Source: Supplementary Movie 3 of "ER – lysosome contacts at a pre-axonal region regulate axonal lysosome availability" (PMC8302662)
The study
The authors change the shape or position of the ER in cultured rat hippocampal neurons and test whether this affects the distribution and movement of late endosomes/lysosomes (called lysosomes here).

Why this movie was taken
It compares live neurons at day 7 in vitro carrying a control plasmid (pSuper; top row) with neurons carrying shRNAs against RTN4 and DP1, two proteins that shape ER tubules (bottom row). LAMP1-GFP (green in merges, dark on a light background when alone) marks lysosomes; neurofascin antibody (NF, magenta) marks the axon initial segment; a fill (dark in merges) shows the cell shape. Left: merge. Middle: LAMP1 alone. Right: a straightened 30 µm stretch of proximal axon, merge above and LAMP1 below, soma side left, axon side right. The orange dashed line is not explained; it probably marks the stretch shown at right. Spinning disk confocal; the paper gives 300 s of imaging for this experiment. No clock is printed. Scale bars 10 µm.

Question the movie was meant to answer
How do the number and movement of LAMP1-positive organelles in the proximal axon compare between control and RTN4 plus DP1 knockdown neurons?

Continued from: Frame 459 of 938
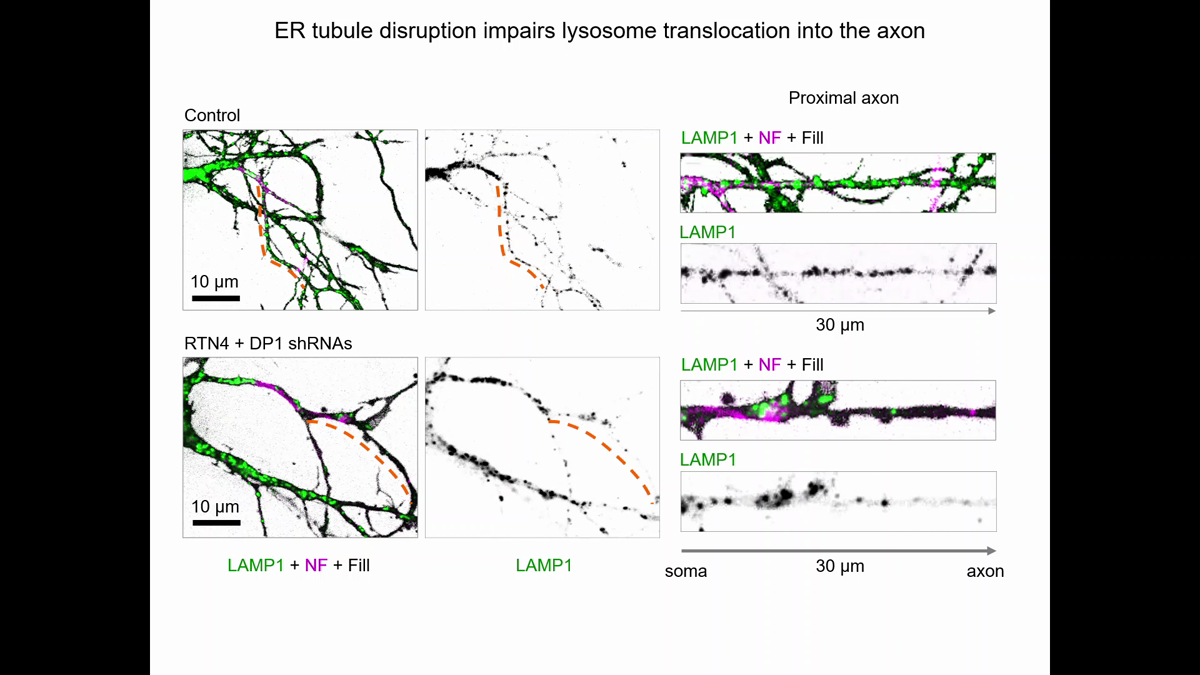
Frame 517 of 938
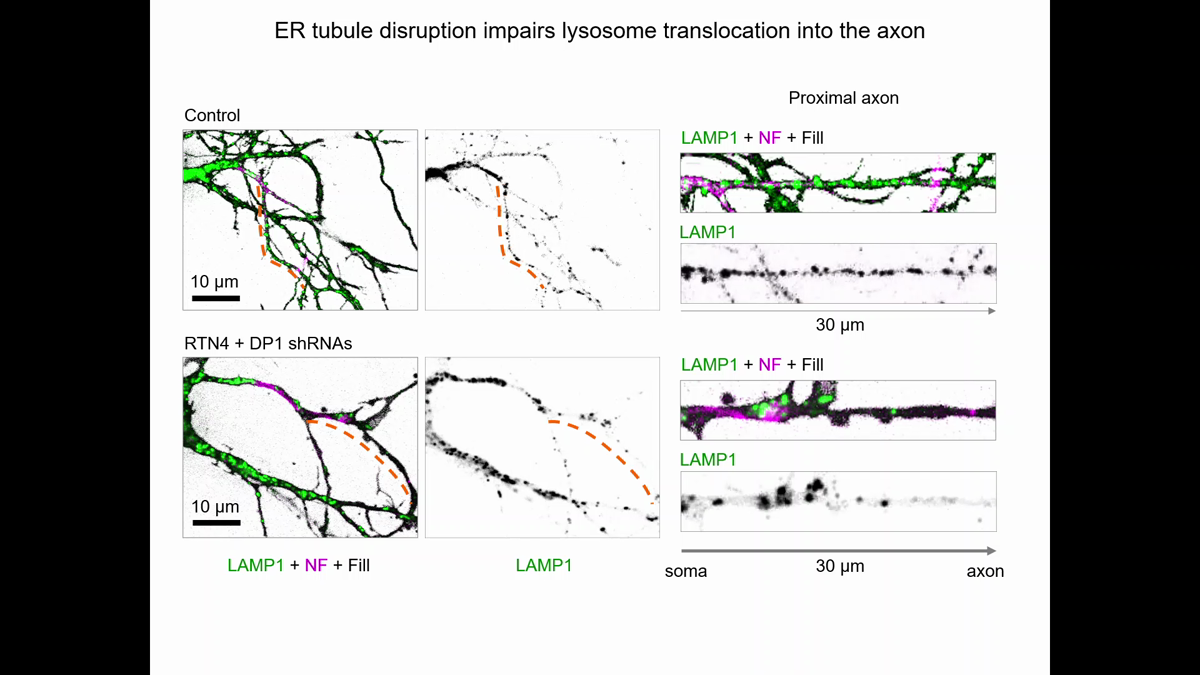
A large knockdown lysosome leaves the neurofascin-side cluster in the outward direction, but goes only as far as the base of the side process. Late in the interval a LAMP1 body on the cluster's outer edge covers at least 2 µm, perhaps 4, within a few seconds and docks beside the side-process group. Large size therefore does not prevent kinesin-like runs, although this one may be diverting into another neurite. Earlier, the body hovering about 2 µm on the cluster's soma side returns to the cluster, as another comes out from the soma end and parks behind it; the two nearly touch, so they could have swapped. The cluster then tightens and reopens into rounded bodies, again favouring docking over fusion. Nothing enters the outer axon, where the lone punctum and the spot on its soma side do not advance.

In the control, the crowded mid-stretch row opens into spaced puncta while LAMP1 reappears in the thinned soma-side gap. One organelle enters that gap from mid-stretch, moving inward, and another enters from the soma side, so traffic in both directions fills it.

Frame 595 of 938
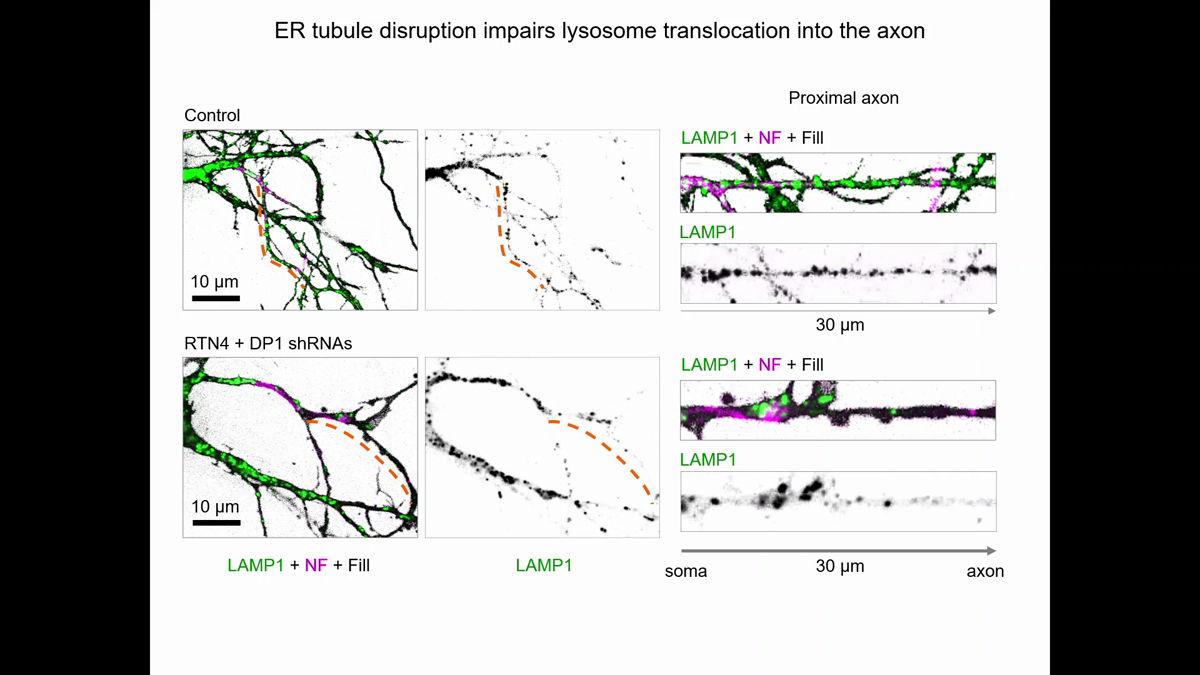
The knockdown lysosomes keep passing from the neurofascin-side cluster to the side process without exporting anything down the axon. A small LAMP1 body detaches from the cluster's outer edge and moves about 1 µm outward, bridging the two groups before it joins the one at the side process. A large body there then shifts about 1 µm farther out and swings back by the end of the interval. Such a short reversal suggests opposing motors or an elastic tether rather than a committed run. The cluster packs more tightly. A separate body nearer the soma stays parked instead of joining it, so delivery to that holding site is intermittent. The lone outer punctum and the spot on its soma side do not advance.

In the control, the mid-stretch stays occupied while LAMP1 crowds at the soma end and, later, at the distal end, leaving sparser puncta between. Organelles are seen moving inward through the outer axon, with occasional short outward shifts, so the axon stays stocked even as its local density changes.

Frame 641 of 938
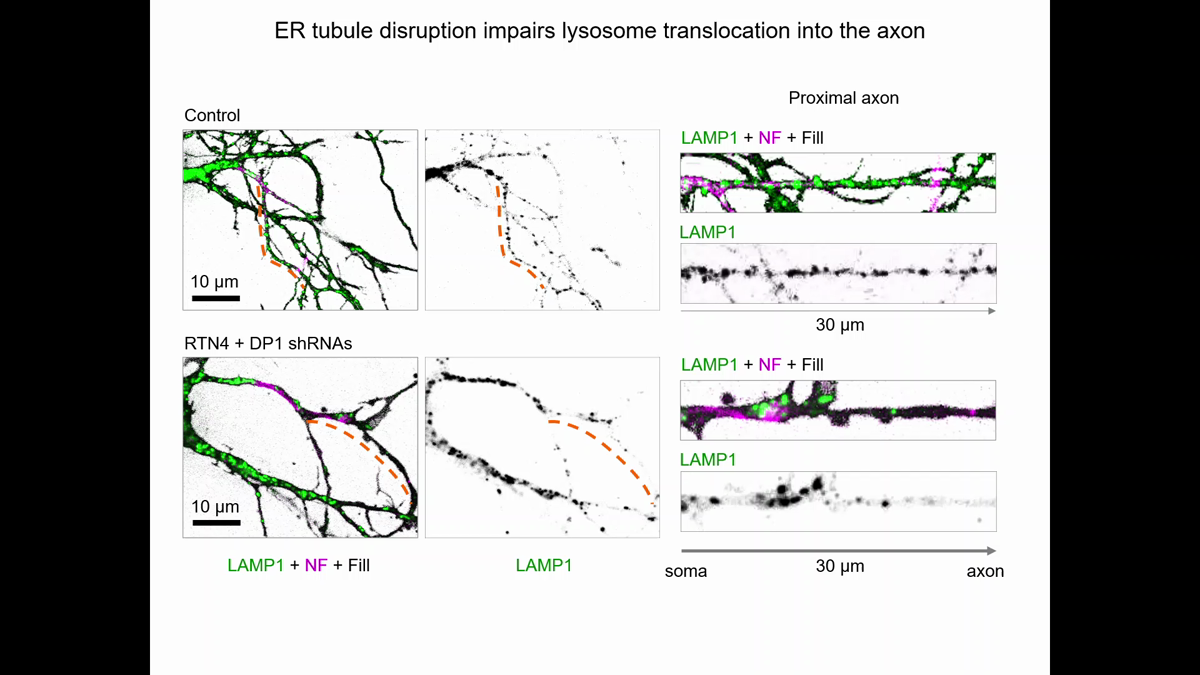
Knockdown lysosomes again bridge the side process and the neurofascin-side cluster, and this time the bridge holds. A large LAMP1 body at the base of the side process shifts about 1 µm toward the cluster, leaving a row of rounded bodies between the two groups that persists to the end of the interval. The cluster itself tightens toward this row. Bodies had crossed outward to the side process before, so exchange between the groups runs both ways, probably by short motor pulls followed by docking or tethering. The bodies stay distinct, so fusion is not needed to explain it. None continues into the outer axon: the lone punctum and the spot on its soma side remain parked, as does the separate body nearer the soma.

In the control, the crowded soma-end group loosens into spaced puncta, and the distal group opens too. A large punctum travels about 5 µm inward from the distal group into the sparse stretch beyond mid-axon, while another moves outward from the soma side toward mid-stretch, so traffic from both ends refills local gaps.

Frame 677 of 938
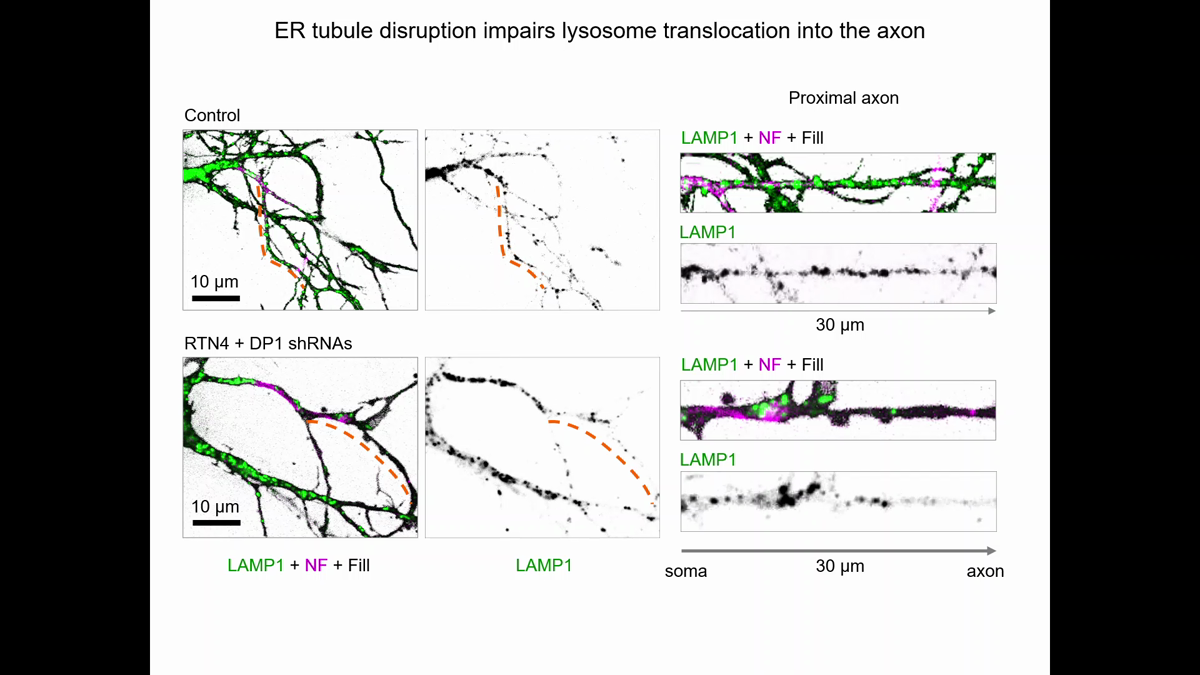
A second lysosome leaves the knockdown cluster for the outer axon. A LAMP1 body separates from the bridge between the neurofascin-side cluster and the side process and travels 7 to 8 µm outward in some 8 s, slowing as it passes the spot that has long been parked there and ending beside the lone punctum. The run fits kinesin on an intact track, and its start shows that this holding site can release organelles into the axon. It is smaller than the bodies it leaves behind, so size or tethering may decide which ones go. The group at the base of the side process shrinks as the cluster becomes more compact, which fits transfer along the bridge. Late in the interval small LAMP1 bodies form a row on the cluster's soma side, from either direction.

The control axon again shifts lysosomes between its stopping points. LAMP1 thins just beyond the soma-end group while mid-stretch puncta pack into a nearly continuous row. One organelle reaches mid-stretch from the soma side and others come in from the distal axon, so the site probably captures passing cargo from both directions.

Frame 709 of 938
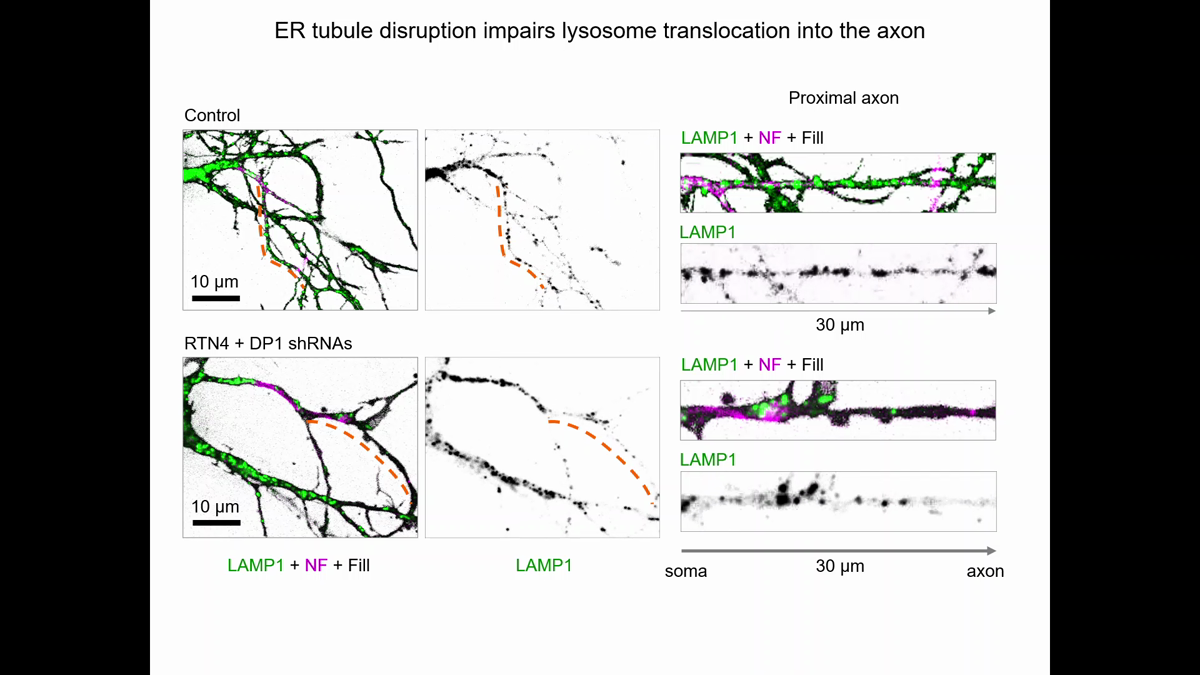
The second knockdown exporter now gets past the parked punctum. The lysosome that ran from the cluster passes it without a long stop, continues to about 3 µm beyond, stalls, then slips back roughly 1 µm toward the soma. Exchange with the parked organelle would look similar. A run, stall and slip back suggests kinesin pulling that fails to persist, with dynein perhaps taking over. Unlike the first exporter, it has not left the stretch, so low supply may reflect weak outward persistence as well as scarce release from the cluster.

Nearer the soma, the body that had long been parked between the soma end and the cluster moves about 3 µm inward and joins the soma end, and a smaller one leaves the cluster's edge in the same direction, so the row there thins by inward transport. The cluster and the bridge to the side process keep their large rounded members.

In the control, LAMP1 organelles draw into compact groups at mid-stretch, just beyond it and at the distal end, leaving sparser gaps. This fits repeated pausing within a well-supplied axon.

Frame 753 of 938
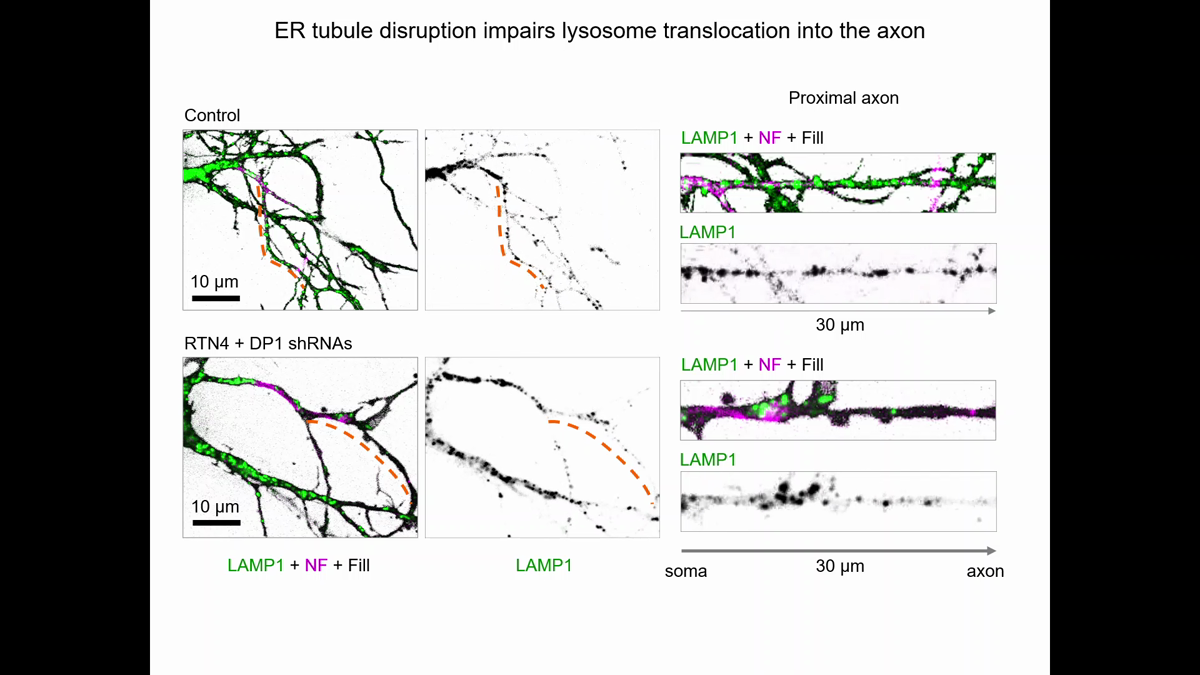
The second knockdown exporter is moving outward again, so its slip back toward the soma was temporary. The lysosome first regains nearly 1 µm, holds almost still through the middle of the interval, then advances again late, ending about 4 µm beyond the parked punctum. Stepwise progress fits kinesin re-engaging after pauses, as in the first exporter, and weakens my suggestion that poor outward persistence limits supply. A smaller, dimmer punctum separates from beside the parked one and creeps about 1 µm outward behind it. The parked punctum and the spot on its soma side do not advance.

Beside neurofascin, the cluster loosens into rounded bodies and its edge spreads 1 to 2 µm toward the soma, while a small body moves outward to meet it.

In the control, the mid-stretch row shrinks to a compact group as two organelles leave it and run about 7 µm toward the soma, and others come inward from the dispersing distal group. LAMP1 just beyond mid-stretch lengthens into a row. Visible transport is therefore mainly inward here, yet the axon remains stocked, so replacement must be arriving as well.

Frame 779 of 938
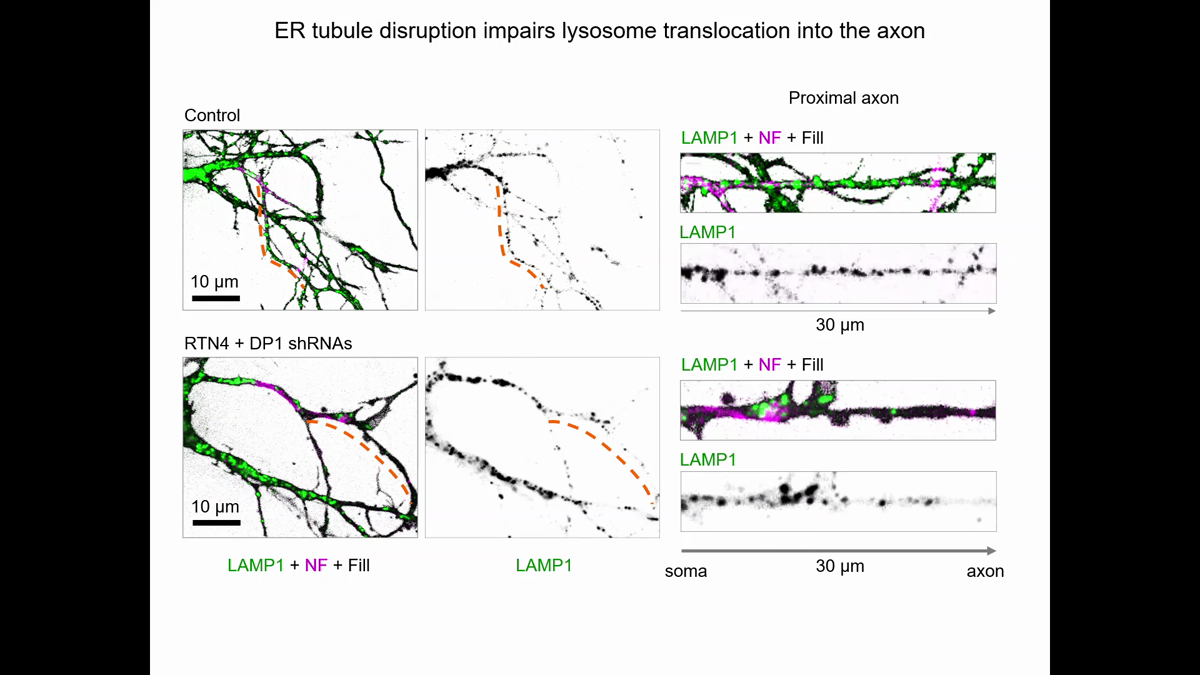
The second knockdown exporter has paused again: the small lysosome stays about 4 µm beyond the parked punctum throughout, shifting no more than a fraction of a micrometre. Its brief runs and long waits fit kinesin engaging only intermittently, with tethering or opposing dynein possibly holding it between runs. The dimmer punctum behind it gains less than 1 µm and stops. At the end of the interval the spot long parked on the soma side of the lone punctum starts to move inward, so a parked organelle can be released, here in the direction dynein would pull.

Nearer the soma, the loose edge of the neurofascin-side cluster changes into a spaced row of small LAMP1 bodies, most distinct late in the interval, while the larger bodies hold together. Several of these can be followed moving toward the soma, so the row is at least partly made by members leaving the cluster.

In the control, soma-side lysosomes draw into a dense group, leaving few puncta just beyond it. The mid-stretch group persists, while the row beyond it opens into spaced puncta, with others drifting in from the distal axon. Inward return explains more of this than outward release.

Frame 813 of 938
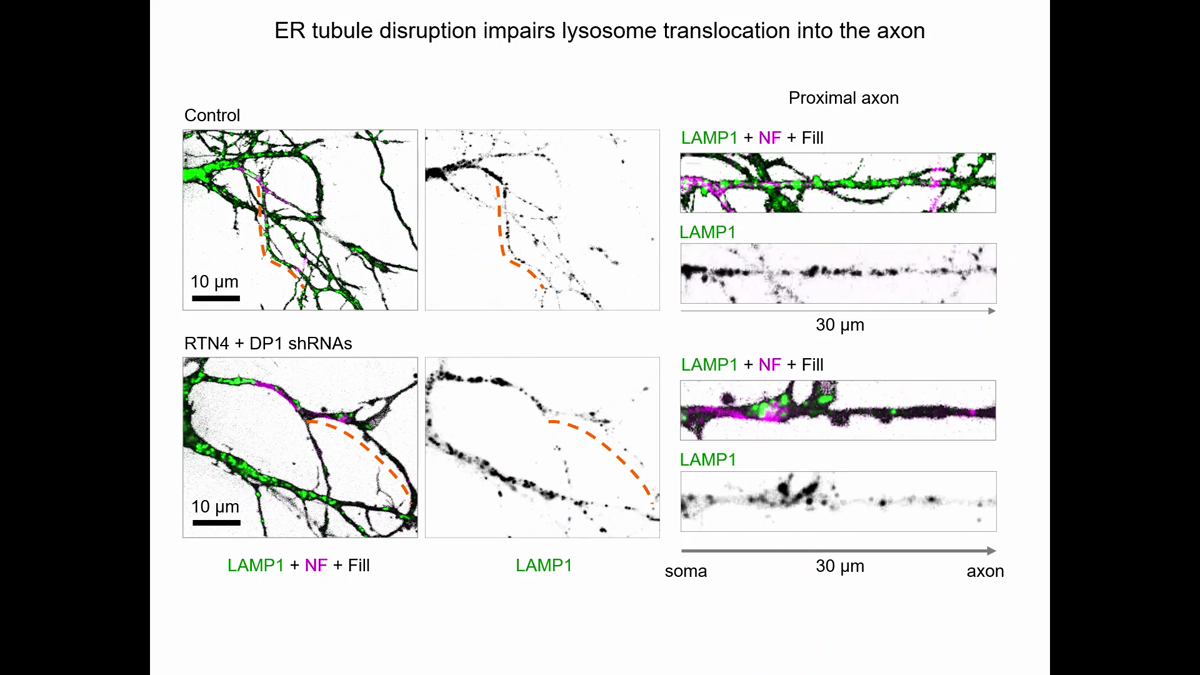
In the knockdown, a small lysosome runs outward while the second exporter waits. The exporter stays between 4 and 5 µm beyond the parked punctum, shifting no more than a fraction of a micrometre. A smaller, dimmer LAMP1 punctum leaves its vicinity and travels about 4 µm farther out in steps, nearing the distal end, so the track beyond the stalled organelle is open and its wait is more likely a matter of its own motors or tethers. In the other direction, the spot released from the soma side of the parked punctum runs 2 to 3 µm inward and joins the group near the side process. Nearer the soma, the row of small bodies fades as one of them runs to the soma end; others may have joined the cluster or lost focus. The large bodies beside neurofascin draw into short chains with the side-process group.

In the control, the dense soma-end group loosens into a row. Its edge spreads outward only slowly, while faster organelles arrive from farther out, so the row is probably built from both sides. Mid-stretch organelles pack more closely as others come inward from the outer axon.

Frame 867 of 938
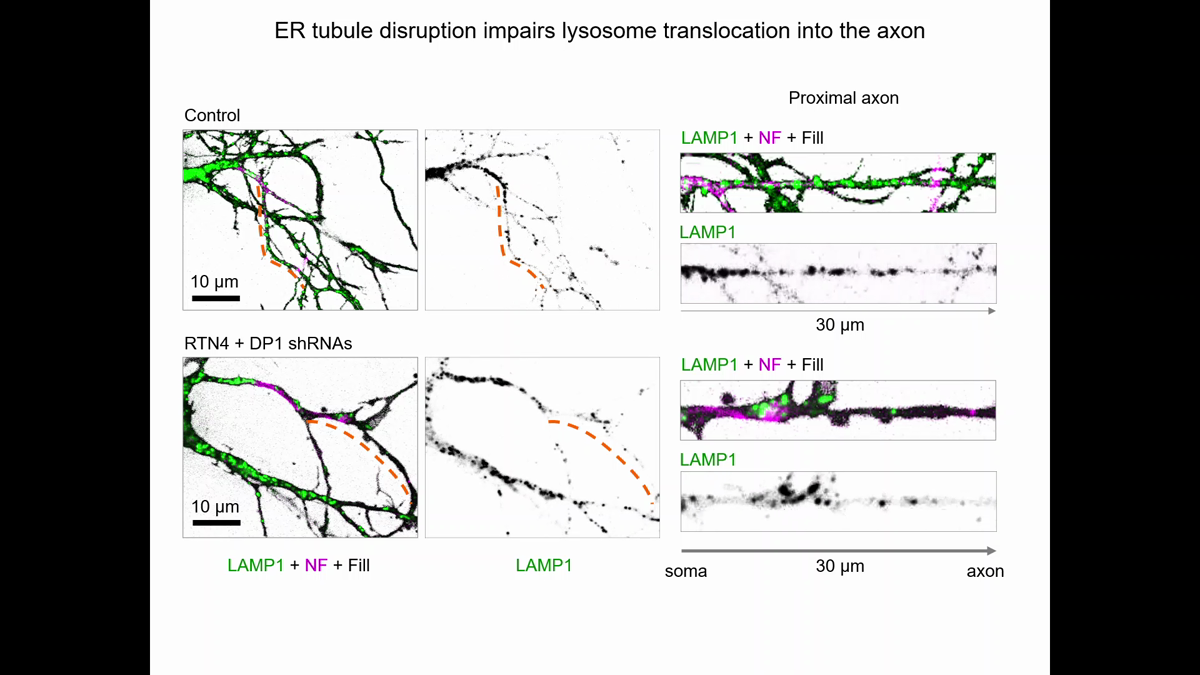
The second knockdown exporter's long wait ends in reversal. The small lysosome runs nearly 2 µm back toward the soma early in the interval, creeps almost another micrometre the same way, then turns outward late and regains about 1 µm, ending about 3 µm beyond the parked punctum. Dynein probably drove the return, with kinesin re-engaging afterward. Its slow outward progress has now been undone twice, so I should not have discounted weak outward persistence: it may limit supply alongside scarce entry. The dimmer punctum that ran ahead of it stops briefly at the distal end and is then gone, probably having left the stretch, so the same axon allows one organelle out while pulling another back.

Beside neurofascin, distinct small LAMP1 bodies reappear where signal had turned diffuse and line up below the large bodies. Regained focus or regrouping would explain this, and none crosses into the outer axon.

In the control, LAMP1 fills the soma-side stretch into a nearly continuous row, while the mid-stretch group opens into a few separate puncta. Organelles run inward from mid-stretch toward this row as its own edge creeps outward, so both contribute and the axon remains stocked.

